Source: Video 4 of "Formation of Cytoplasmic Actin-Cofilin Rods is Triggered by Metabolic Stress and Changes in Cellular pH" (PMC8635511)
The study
The authors expose Dictyostelium discoideum amoebae to different stressors and use live-cell imaging, fixed-cell labelling and bleaching experiments to study cytoplasmic rods, bundles made mainly of actin and cofilin.

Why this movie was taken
It is a FRAP (fluorescence recovery after photobleaching) experiment on rods that had already formed. Living cells expressing GFP-cofilin (green; shows where cofilin is, both in rods and diffuse in the cytoplasm) were treated with 10 mM sodium azide, which depletes ATP, for 60 min to induce rods. A region of interest (ROI) on a rod was bleached with a 488-nm laser at full power, and the GFP signal was then followed. The ROI is not marked in the two frames seen, and the time of the bleach is not stated. Single-panel confocal view; the printed clock runs from 0.0 to 257.9 s, about 1 s per frame on average. Scale bar 10 µm.

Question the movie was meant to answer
Does GFP-cofilin fluorescence return to the bleached part of a rod, and if so, how much and how fast?

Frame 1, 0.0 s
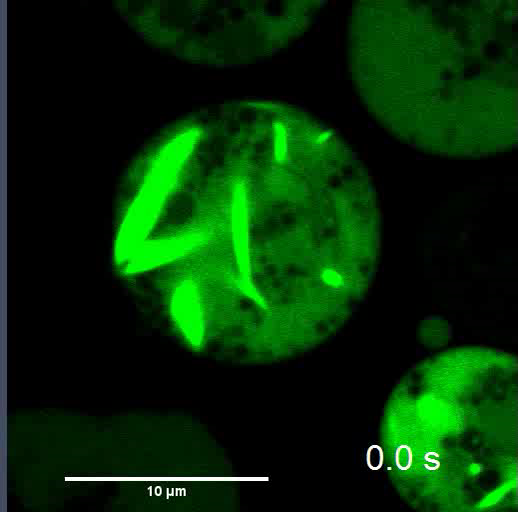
These Dictyostelium amoebae have locked part of their cofilin into cytoplasmic rods after an hour in azide. In a crawling amoeba, actin filaments turn over within seconds to tens of seconds: ATP-actin adds at growing ends, ages to ADP-actin, and cofilin binds this older actin, severs it and helps return subunits for reuse. Azide blocks mitochondrial respiration, so ATP falls and ADP-actin, cofilin's preferred partner, probably accumulates, favouring densely cofilin-decorated bundles. In other cells, such rods are thought to spare ATP by halting filament turnover.

The central cell, about 13 µm across, is round and shows no pseudopods, consistent with stalled actin-driven motility. GFP-cofilin fills several rods, the longest about 8 µm, two of them meeting in a V near the cortex; the short or oval ones may be rods cut obliquely by the optical section. A dimmer diffuse pool remains in the cytoplasm, excluded from vesicles and vacuoles. One neighbour also has rods, while others show only diffuse signal in this plane.

The bleach will test whether rod-bound cofilin exchanges with this pool. Return of signal would mean exchange; a lasting gap would mean stable binding. No bleached gap is evident yet, though the rods look saturated, which could hide partial changes.

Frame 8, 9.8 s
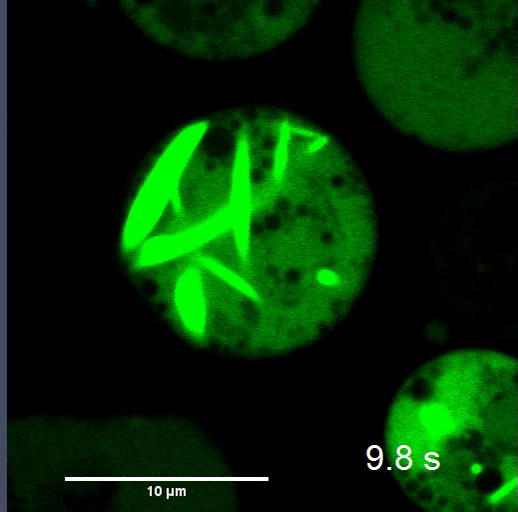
The rods show no sign of exchange or loss yet: none has a bleached gap, though saturation could still hide a partial dip. The central rod seems to extend toward the cortex, the rod angled toward it now touches it in projection, and a thin rod appears near the cortex, but these are probably not ten seconds of assembly. The neighbouring cells' outlines draw in and a small round body beside them fades at the same time, so the optical section has most likely moved to another height in the cells.

The new level shows that the rods form a three-dimensional array, tilted and crossing at different depths. The V is two separate rods that overlap near the cortex, and the central rod's bent tail is a separate rod. The cell stays round without pseudopods, and vesicles lie between the rods, so these bundles share the cytoplasm with organelles. Rod lengths from single sections are therefore unreliable.

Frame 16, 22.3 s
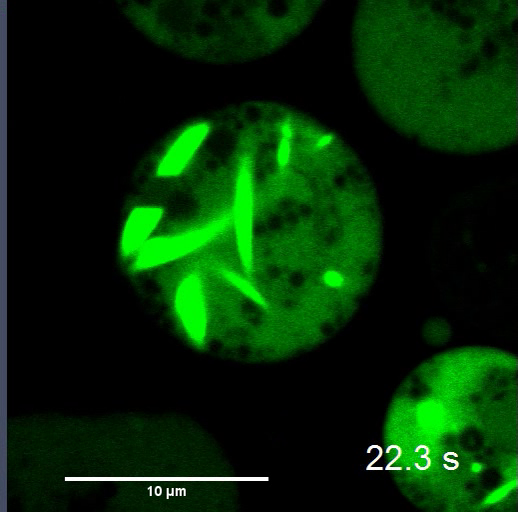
The bleach has now destroyed the GFP fluorescence in the middle of the thick rod lying along the cortex, between 17.7 and 22.3 s. The gap, about 1.7 µm along the rod, ends in straight, parallel edges and takes in the small side spur, so it marks the laser's region rather than cofilin-driven severing. The two bright ends stay aligned, so the darkened rod probably still joins them. The gap starts at less than half the brightness of the open cytoplasm, as expected if filaments carrying bleached cofilin still fill that space, though the laser may also have depleted soluble GFP-cofilin nearby.

The edges are sharp and the floor of the gap is evenly dark in this first view, so bound cofilin has not visibly spread along the rod. Freely diffusing cofilin would normally blur such a border within a second or so. This dark floor is the baseline for exchange: cofilin arriving from the cytoplasm should brighten the whole stretch, whereas cofilin sliding along the rod should advance from the two faces.

The unbleached rods also look thinner, and the thin one near the cortex disappears, but this began before the bleach while neighbouring outlines widened and the small round body brightened. The focal plane is therefore probably drifting again, rather than the rods dissolving, and that drift could mimic or mask recovery.

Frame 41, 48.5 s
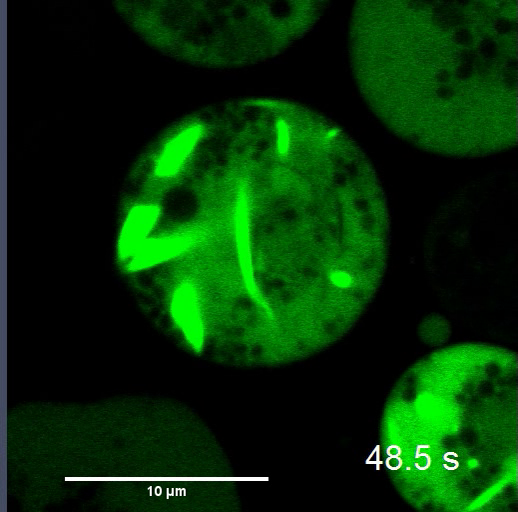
The rod is taking up fresh GFP-cofilin: about 26 s after the gap was first seen, the bleached stretch has risen from less than half the brightness of the cytoplasm to slightly above it, passing it at about 43 s. The cytoplasm did not brighten as a whole, so diffuse signal alone cannot account for the change. The floor of the gap rises evenly while its faces stay nearly straight, which favours binding from the surrounding cytoplasm over cofilin spreading from the bright ends. The first quick rise, over a few seconds, may partly be soluble cofilin diffusing back; the slower climb fits unbleached cofilin replacing bleached cofilin on filaments that stayed in place. Reversible darkening of GFP could also contribute.

The stretch is still far dimmer than the ends. About a third of the difference from the first gap level has returned, and because the ends are saturated, this is an upper limit.

The other rods are probably not remodelling. They briefly broaden, then the slanted rod shortens and the central rod regains its bent tail while a vacuole sharpens nearby. The V also re-forms, so the optical section is back near its starting level. Because the gap brightens steadily through shifts in both directions, focal drift cannot easily explain its recovery.

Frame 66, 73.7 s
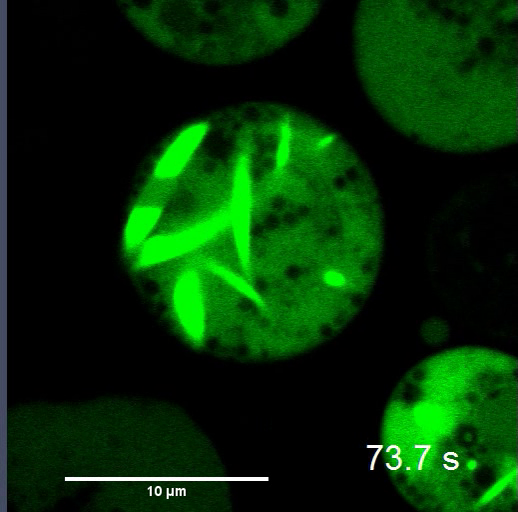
The bleached stretch continues to recover: more than 50 s after the bleach it is about 1.4 times as bright as the cytoplasm, roughly three times its first level. The band between the bright ends has the rod's width and straight sides and stands out from both flanks, so it is now mainly cofilin bound to filaments in the gap rather than cytoplasm. The filaments therefore probably stayed in place and are being relabelled. The faces stay straight and the rise is even along the gap, again favouring exchange with the soluble pool.

This takes tens of seconds, slower than the seconds typical of cofilin in dynamic actin networks, so binding is tight but not permanent. The stretch has regained at most about half the difference from the saturated ends, and the climb is slowing.

The other rods probably keep their real lengths. The slanted rod lengthens toward the central rod and the bent tail separates, with a brief partial reversal, while the vacuole fades and the cell outlines draw in. The optical section is moving back through the array, and the gap brightens through this second change of level too.

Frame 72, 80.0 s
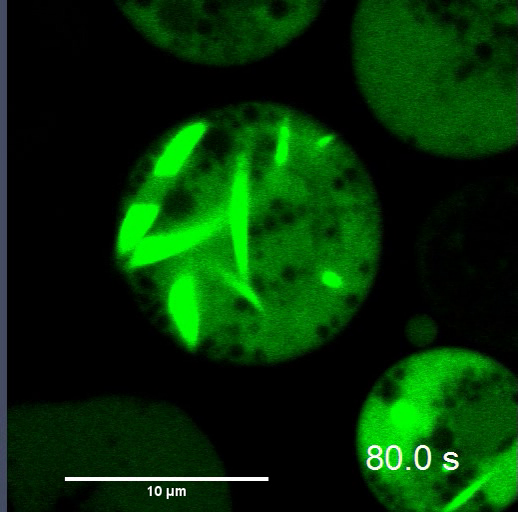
The bleached stretch keeps the cofilin it has regained: about 58 s after the gap was first seen, it is roughly 1.4 times as bright as the cytoplasm and still clearly dimmer than its ends. Little is added over these six seconds, as expected for exchange that is slowing. Its faces remain nearly straight. The gap narrows slightly, but the lower bright segment lengthens and shifts outward with the cell edge, so changing rod geometry in the section is likelier than cofilin creeping inward. The band holds its brightness while the neighbouring vacuole darkens, which supports cofilin bound within the rod.

The other rods are probably not disassembling. The slanted rod draws back from the central rod and the thin rod below fades at one end, mostly after 76.8 s, as the vacuole sharpens and several cell outlines widen. The section is therefore reversing towards its earlier level. In the rod-bearing neighbour, the edge, thick rod and vesicles shift about 1 µm towards the central cell, without a visible pseudopod; tilt or passive movement fits better than crawling.

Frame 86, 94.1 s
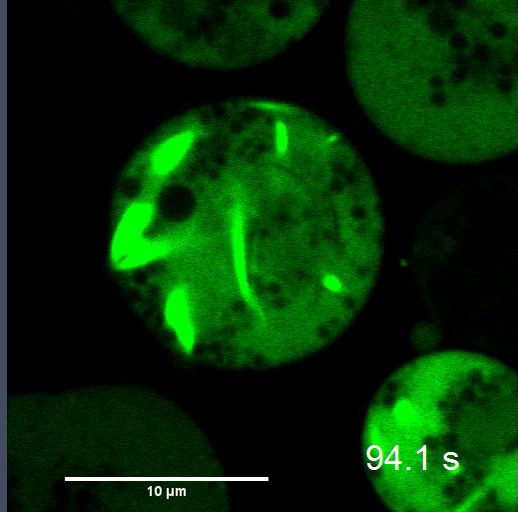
Exchange into the bleached rod is slowing: about 72 s after the gap was first seen, its signal is little changed since 80 s, even though the surrounding cytoplasm dims with the new optical level. The stretch is now about 1.6 times as bright as the cytoplasm, but remains well below its two ends. The lower end keeps a nearly straight face; the upper one looks narrower and rounder, without bright signal advancing into the gap. The band runs between two dark vacuoles and is brighter than the open cytoplasm, so cytoplasm squeezed between them cannot supply all its signal; relabelled filaments probably join the ends.

The other changes are mostly complete by 86 s, too abrupt and coordinated for remodelling. The slanted rod shortens into the V, the central rod regains its bent tail and a thin rod appears along the cortex as cell outlines widen, so the section has probably shifted again. A dark slit at the V's tip supports two separate rods. The rod-bearing neighbour partly shifts back, which also argues against crawling.

A small GFP-cofilin-containing body appears outside the cell at 87.8 s, moves closer and is gone by 94.1 s. It is probably a drifting vesicle or cell fragment rather than a bleb, since no neck joins it to the cell.

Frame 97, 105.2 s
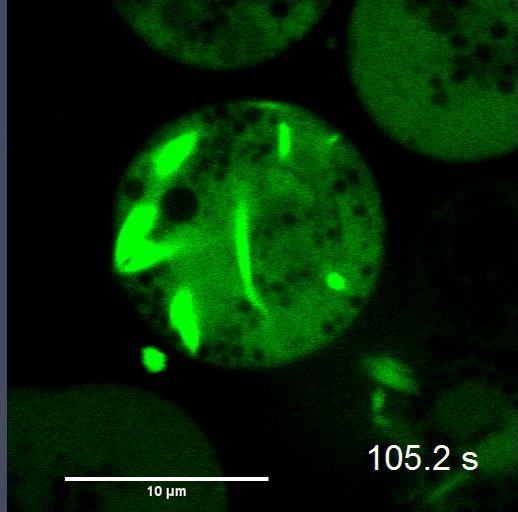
The rod-bearing neighbour has apparently lysed: its outline is still complete at 102.0 s, is breaking up at 103.6 s with a haze beside it, and by 105.2 s its bright cytoplasmic GFP-cofilin has gone. Such abrupt loss fits membrane rupture releasing soluble cofilin into the medium, rather than focal drift, because the central cell stays in view with its rods little changed. ATP depletion may have contributed by disabling the contractile vacuole, which expels water, though light damage is also possible.

Several rod-like pieces remain, one displaced to about the former cell edge. They therefore keep some cofilin for at least a moment after the soluble pool is lost, consistent with tight binding. They look dimmer, which could mean partial loss or a changed focal position. A faint round body also remains, possibly the nucleus.

In the intact central cell, the bleached stretch is only slightly brighter than eleven seconds earlier, about 83 s after the gap was first seen. It stands near 1.65 times the cytoplasm but clearly below its ends, so recovery is slow and still incomplete. A bright, ragged body beside this cell shifts along its outside without a visible neck, so it is probably drifting debris.

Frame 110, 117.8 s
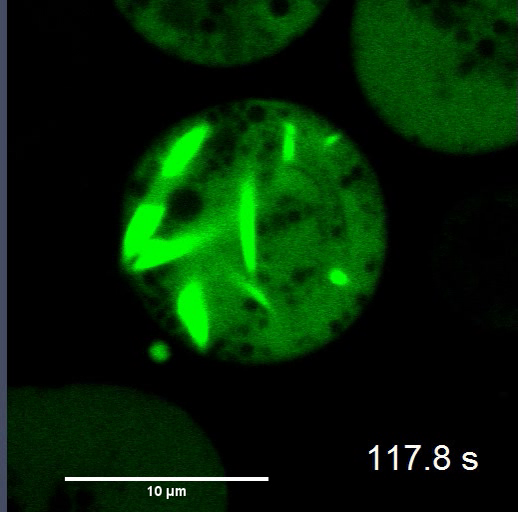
The lysed neighbour's contents disperse: its cytoplasmic haze is nearly gone by 106.7 s, as expected for soluble GFP-cofilin diluting into the medium. Its rod pieces shift between frames, are still recognisable at 109.9 s and almost gone at 111.5 s, probably because they float out of the focal plane once no longer held inside a cell. Losing cofilin or falling apart in the medium would look similar, so these rods cannot show how long binding outlasts lysis.

In the intact central cell, the bleached stretch recovers a little more. About 96 s after the gap was first seen it is near 1.7 times as bright as the cytoplasm, with the gap still plain between the saturated ends. The upper end, rounded earlier, has regained a straighter face, so that rounding came from the section's level rather than cofilin movement. The slanted rod lengthens, the bent tail separates and the vacuole blurs, mostly after 109.9 s, repeating the earlier focal shift, which may also lend the gap some of its added brightness. The V's tip now opens into a notch, again favouring two rods.

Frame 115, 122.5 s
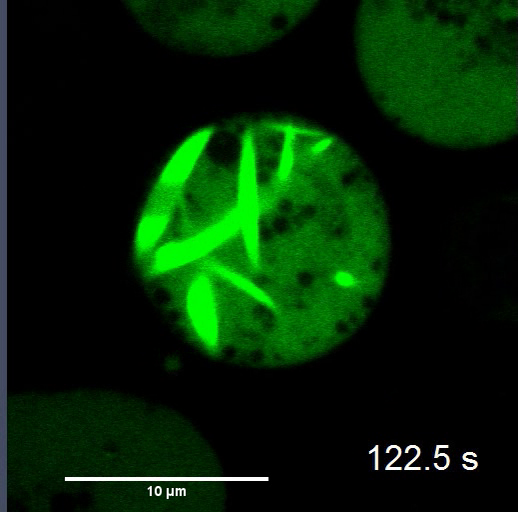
The bleached rod keeps its structure and has regained much visible cofilin: about 100 s after the gap was first seen, the stretch is about 1.7 times as bright as the cytoplasm. The cell's outline is nearly the same size as just after the bleach, so the level is probably comparable, yet the gap is about four times as bright as in that first view. Both bright faces remain straight and the band matches the rod's width, which fits unbleached cofilin binding all along filaments that stayed in place. It has regained at most about two thirds of the difference from the saturated ends. A faint strand beside the gap may be the side spur, also relabelled.

The V now separates completely, settling that it is two rods. The slanted rod reaches the central one, which appears nearly 2 µm longer, while a thin rod emerges along the cortex. Growth that fast in several ATP-depleted rods at once is unlikely. The cell outlines draw in and one vacuole gives way to another over the same steps after 119.3 s, so the section has probably moved through stable, tilted rods.

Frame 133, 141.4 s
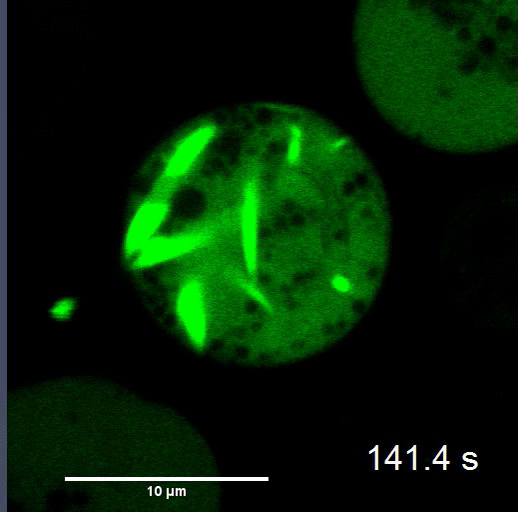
The bleached stretch holds its recovered cofilin, about 119 s after the gap was first seen: it is near 1.9 times as bright as the cytoplasm, but barely brighter in itself than at 122.5 s. Recovery is thus flattening while the stretch remains dimmer than its ends, which leaves a share of bound cofilin that exchanges very slowly or not at all. Both faces remain distinct. The band between the bright ends narrows as the upper segment narrows, and stands out between a vacuole and darker peripheral cytoplasm, as expected if relabelled filaments link them.

The strand beside the gap briefly brightens toward the slanted rod at 125.6 s, then disappears. It could therefore be a partly bleached thin rod rather than only the spur.

From 128.8 s the slanted and central rods shorten and the V closes again as a vacuole appears, repeating the earlier changes of level rather than showing disassembly. The upper neighbour withdraws over several seconds without leaving a haze, unlike the lysed cell, so it has probably left the focal plane.

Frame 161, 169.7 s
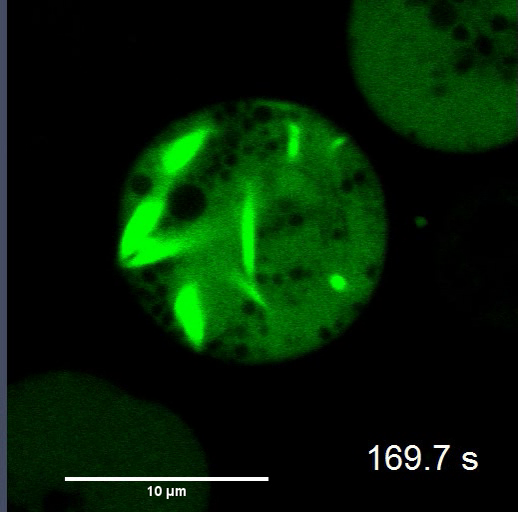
The bleached rod keeps its partly recovered cofilin, about 147 s after the gap was first seen. Through 149.3 s the stretch stays about 1.9 times as bright as the cytoplasm, with straight bright faces. From 155.6 s the band dims and the faces look tapered, but the cytoplasm dims too and the stretch stays 1.8 to 1.9 times as bright, so the optical section has most likely moved rather than cofilin leaving the rod or creeping inward. Recovery has nearly levelled off, with the stretch still below its ends. The band now passes through a narrow waist between two vacuoles, still continuous with both ends and brighter than open cytoplasm, as expected for relabelled filaments.

The other rods again follow the section. The slanted rod reaches the central one by 146.1 s, shortens into the V by 155.6 s and partly lengthens again by 169.7 s, while the central rod's apparent tail joins and separates. Such repeated returns to earlier forms argue against assembly or disassembly. The cell remains round, without pseudopods, so its actin machinery shows no sign of restarting.

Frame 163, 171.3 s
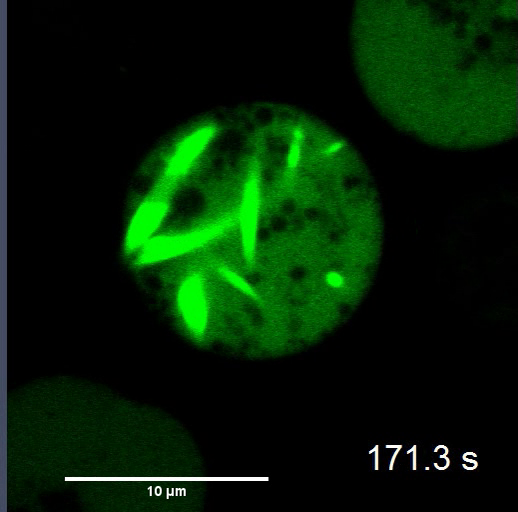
The bleached rod still carries its regained cofilin about 149 s after the gap was first seen. Within 1.6 s the stretch returns to about twice the brightness of the cytoplasm as the lower end regains a straight face, which confirms that the recent dimming and tapering came from the section's level. The band is nearly as wide as the rod, so unbleached cofilin has probably bound throughout it. It stays dimmer than the ends, having regained at most about two thirds of the difference, so part of the original cofilin may still be bound.

The slanted rod sharpens out to the central rod, about 2 µm farther, within 1.6 s. Growth would require each filament to add several hundred actin subunits per second, implausible with ATP depleted. A blurred haze already marked that stretch, so it was probably present but out of focus. The V opens and the lower thin rod separates from the central one as cell outlines draw in and vacuoles change, again fitting a shifted section through stable, tilted rods.

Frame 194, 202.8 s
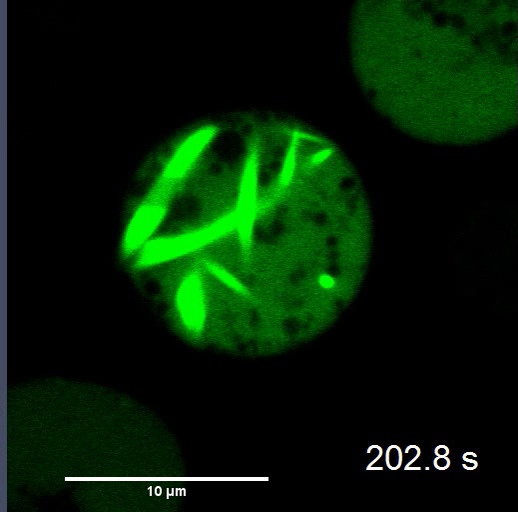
The bleached stretch is now about 2.2 times as bright as the cytoplasm, three minutes after the gap was first seen. Its own signal has risen only modestly since 171 s, and most of the recovery came in the first minute or so, so exchange is approaching a limit or continuing very slowly. The band keeps the rod's width and straight sides, with an even floor between two straight faces, which fits binding from the cytoplasm rather than inward spread. It still falls short of the unbleached ends, so exchange is incomplete. Part of the latest rise may come from the changing optical level.

The slanted rod now appears to pass the central one, with a faint curved continuation toward the short rod near the far cortex. These may be parts of one bent bundle about 8 µm long, or separate rods meeting in projection. This link and a thin cortical rod both show at 176.0 s, weaken by 187.0 s and return by 202.8 s, while vacuoles and cell outlines shift too. A section moving back and forth through stable rods explains this better than repeated assembly.

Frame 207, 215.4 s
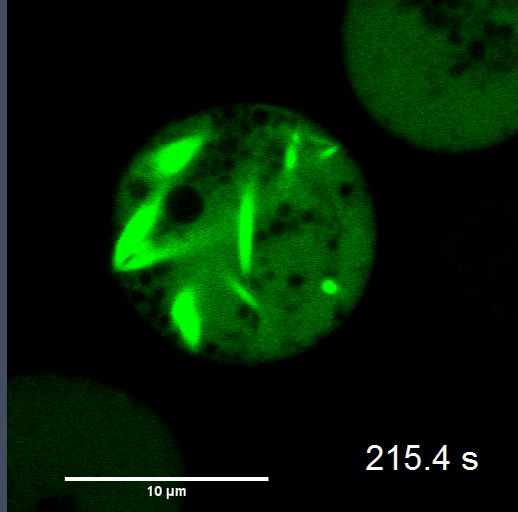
The bleached stretch dims by 215.4 s, about 193 s after the gap was first seen, but this is probably not loss of its recovered cofilin. Until 207.5 s it stays more than twice as bright as the cytoplasm; then the bright faces taper and the band narrows to a waist between two vacuoles, still continuous with both ends and about 1.8 times as bright as the cytoplasm. The same dimming and form appeared around 155-170 s and then reversed, so it most likely reflects the section's level.

The other rods fit stable, tilted bundles. The slanted rod loses its curved continuation first, then its stretch toward the central rod, leaving a haze along that path while its cortical end stays bright. This progressive loss favours one bent bundle leaving the focal plane from its far end. Depolymerization from that end could look similar, but the central rod and the thin lower rod also slide along their own axes as the cell outlines widen and vacuoles sharpen, mostly after 210.7 s, so a shifted section is likelier.

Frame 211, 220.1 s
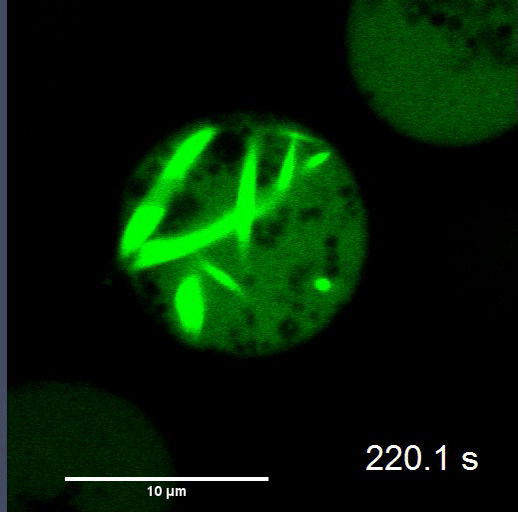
The bleached rod again shows its regained cofilin about 198 s after the gap was first seen. By 218.5 s both bright ends have regained straight faces, and by 220.1 s the stretch is back to about 2.2 times the brightness of the cytoplasm, as at 202.8 s, while the adjoining vacuole shrinks and blurs. This reversal confirms that the recent dimming and tapering came from the section's level. The matching levels show little further exchange over the past 17 s, with the stretch still dimmer than its ends.

The slanted rod reaches the central one again between 217.0 and 218.5 s, far too fast for growth, which makes depolymerization an unlikely cause of its earlier shortening. Its faint continuation toward the short rod strengthens last, after having disappeared first, as expected if one bent, tilted bundle re-enters the section; separate rods remain possible. The central rod slides along its axis, the V opens and the cell outlines draw in over the same step, fitting a focal shift through stable rods.

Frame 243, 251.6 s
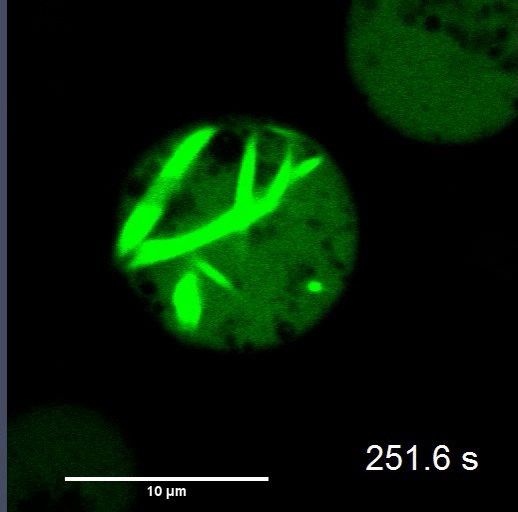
The bleached stretch remains partly refilled about 229 s after the gap was first seen, near 2.3 times the brightness of the cytoplasm. Around 228-231 s it looks brighter still and the gap shorter, but both changes reverse by 240.6 s, so that peak mostly follows the section's level. At 251.6 s it is only slightly brighter than at 220.1 s and stays below the ends. Exchange has therefore nearly levelled off, with at most about three quarters of the difference from the saturated ends regained.

The rods again fit a stable, tilted array. By 231.1 s the slanted rod joins the outermost short rod in a continuous bundle about 9 µm long, while the inner arm fades; the arms part by 240.6 s and meet again by 251.6 s. A single bent bundle is therefore too simple: at least two arms meet it, either splayed filaments or rods overlapping in depth. A strand between the bleached stretch and the slanted rod is visible from about 225 to 233 s and weakly at 246.9 s, favouring a persistent thin rod. The central cell's outline narrows and widens in step, as expected for changing optical levels.

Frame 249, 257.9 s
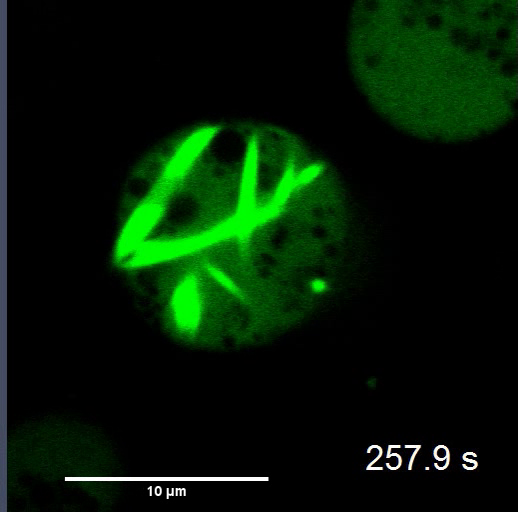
The rods end the movie with the bleached stretch partly, not fully, refilled about 236 s after the gap was first seen. It holds a similar brightness through 256.3 s and dims slightly in the last frame as a vacuole sharpens beside it, a change seen with earlier focal shifts. Cofilin in these rods therefore exchanges over tens of seconds, but the saturated ends stay brighter, so some remains tightly held or the laser damaged binding sites.

Between 256.3 and 257.9 s the central cell probably ruptures. Its side away from the bleached rod loses its sharp edge, the cytoplasm there falls to little more than half its brightness, and a haze fading outward appears in the medium just beyond. Earlier focal shifts narrowed the outline without such a haze, and the upper neighbour on that side keeps its brightness, so drift alone does not fit. The same haze marked the start of lysis in the rod-bearing neighbour. The lower neighbour shrinks and vesicles sharpen in the same step, so a focal shift or collapse of the cell may add to it. The rods stay bright and keep their arrangement as soluble cofilin starts to leave; the movie stops before showing how long they last.

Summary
After an hour in azide, these amoebae hold part of their GFP-cofilin in rods, beside a diffuse cytoplasmic pool. Low ATP probably stalls actin turnover and leaves ADP-actin, which cofilin binds strongly, packed into bundles. The central cell stays round and shows no pseudopods.

The laser darkened about 1.7 µm of the cortical rod between 17.7 and 22.3 s. The bleached stretch then brightens gradually: it starts below half the cytoplasm's brightness, passes it at about 43 s, and reaches about 2.3 times it near the end. Its floor rises evenly between straight faces, so fresh cofilin probably binds from the cytoplasm along filaments that stayed in place. The rise slows, and the stretch never matches its ends.

The other rods repeatedly seem to lengthen, shorten, join and part. Cell outlines and vacuoles change with them, so the section is probably moving through a stable, tilted array. A rod-bearing neighbour apparently lysed between 102.0 and 105.2 s. Its soluble cofilin dispersed while rod pieces stayed visible until about 110 s. The central cell probably starts to rupture in the last frame.

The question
Fluorescence returns, but slowly and incompletely. The gap is about 0.4 times the cytoplasm at 22.3 s, 1.2 at 48.5 s, 1.4 at 73.7 s, 1.7 at 122.5 s, 2.2 at 202.8 s and 2.3 at 251.6 s. About half of the visible rise comes within roughly 30 s, and little is added after about three minutes. The rise also appears between times when the cell outline has a similar size, so focal drift does not explain it, although drift causes brief dips and peaks.

How much of the rod's cofilin exchanges is less certain. The unbleached ends are saturated, so the stretch regained at most about three quarters of the difference, assuming the display is linear, and perhaps much less. Soluble cofilin diffusing back, reversible darkening of GFP and laser damage could each change the value. Other work found 83% mobile cofilin in untreated Dictyostelium and about 3% in mature nuclear rods (PMC5225641); these cytoplasmic rods visibly exchange some cofilin after an hour of azide. Only cofilin is tagged, so actin turnover is not measured.

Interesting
First, rod pieces outlast the neighbour's soluble cofilin by several seconds, which suggests they need neither intact cytoplasm nor free cofilin to persist briefly, even though bound cofilin exchanges over tens of seconds. I am fairly confident of the lysis, but not of how long the rods survive. Permeabilizing cells and washing out cytosol, with or without added ATP, would show whether cofilin leaves once none is free to replace it.

Second, the slanted rod meets at least two arms, forming a branched bundle by 257.9 s, while the central cell's outline narrows from about 13 to 11.5 µm. Rods could splay, crosslink, or be pushed together by real shrinkage; overlap and drift are at least as likely. Rapid z-stacks with a volume marker, then electron tomography of the junctions, would decide.

Third, the bleached stretch brightens fast at first and then levels off below its ends. Cofilin near the rod's surface might exchange while cofilin in its core stays trapped, or some sites might be damaged. My confidence in either is low. Unsaturated bleaching of thin and thick rods, with tagged actin beside cofilin and repeated bleaches of one site, would separate them.

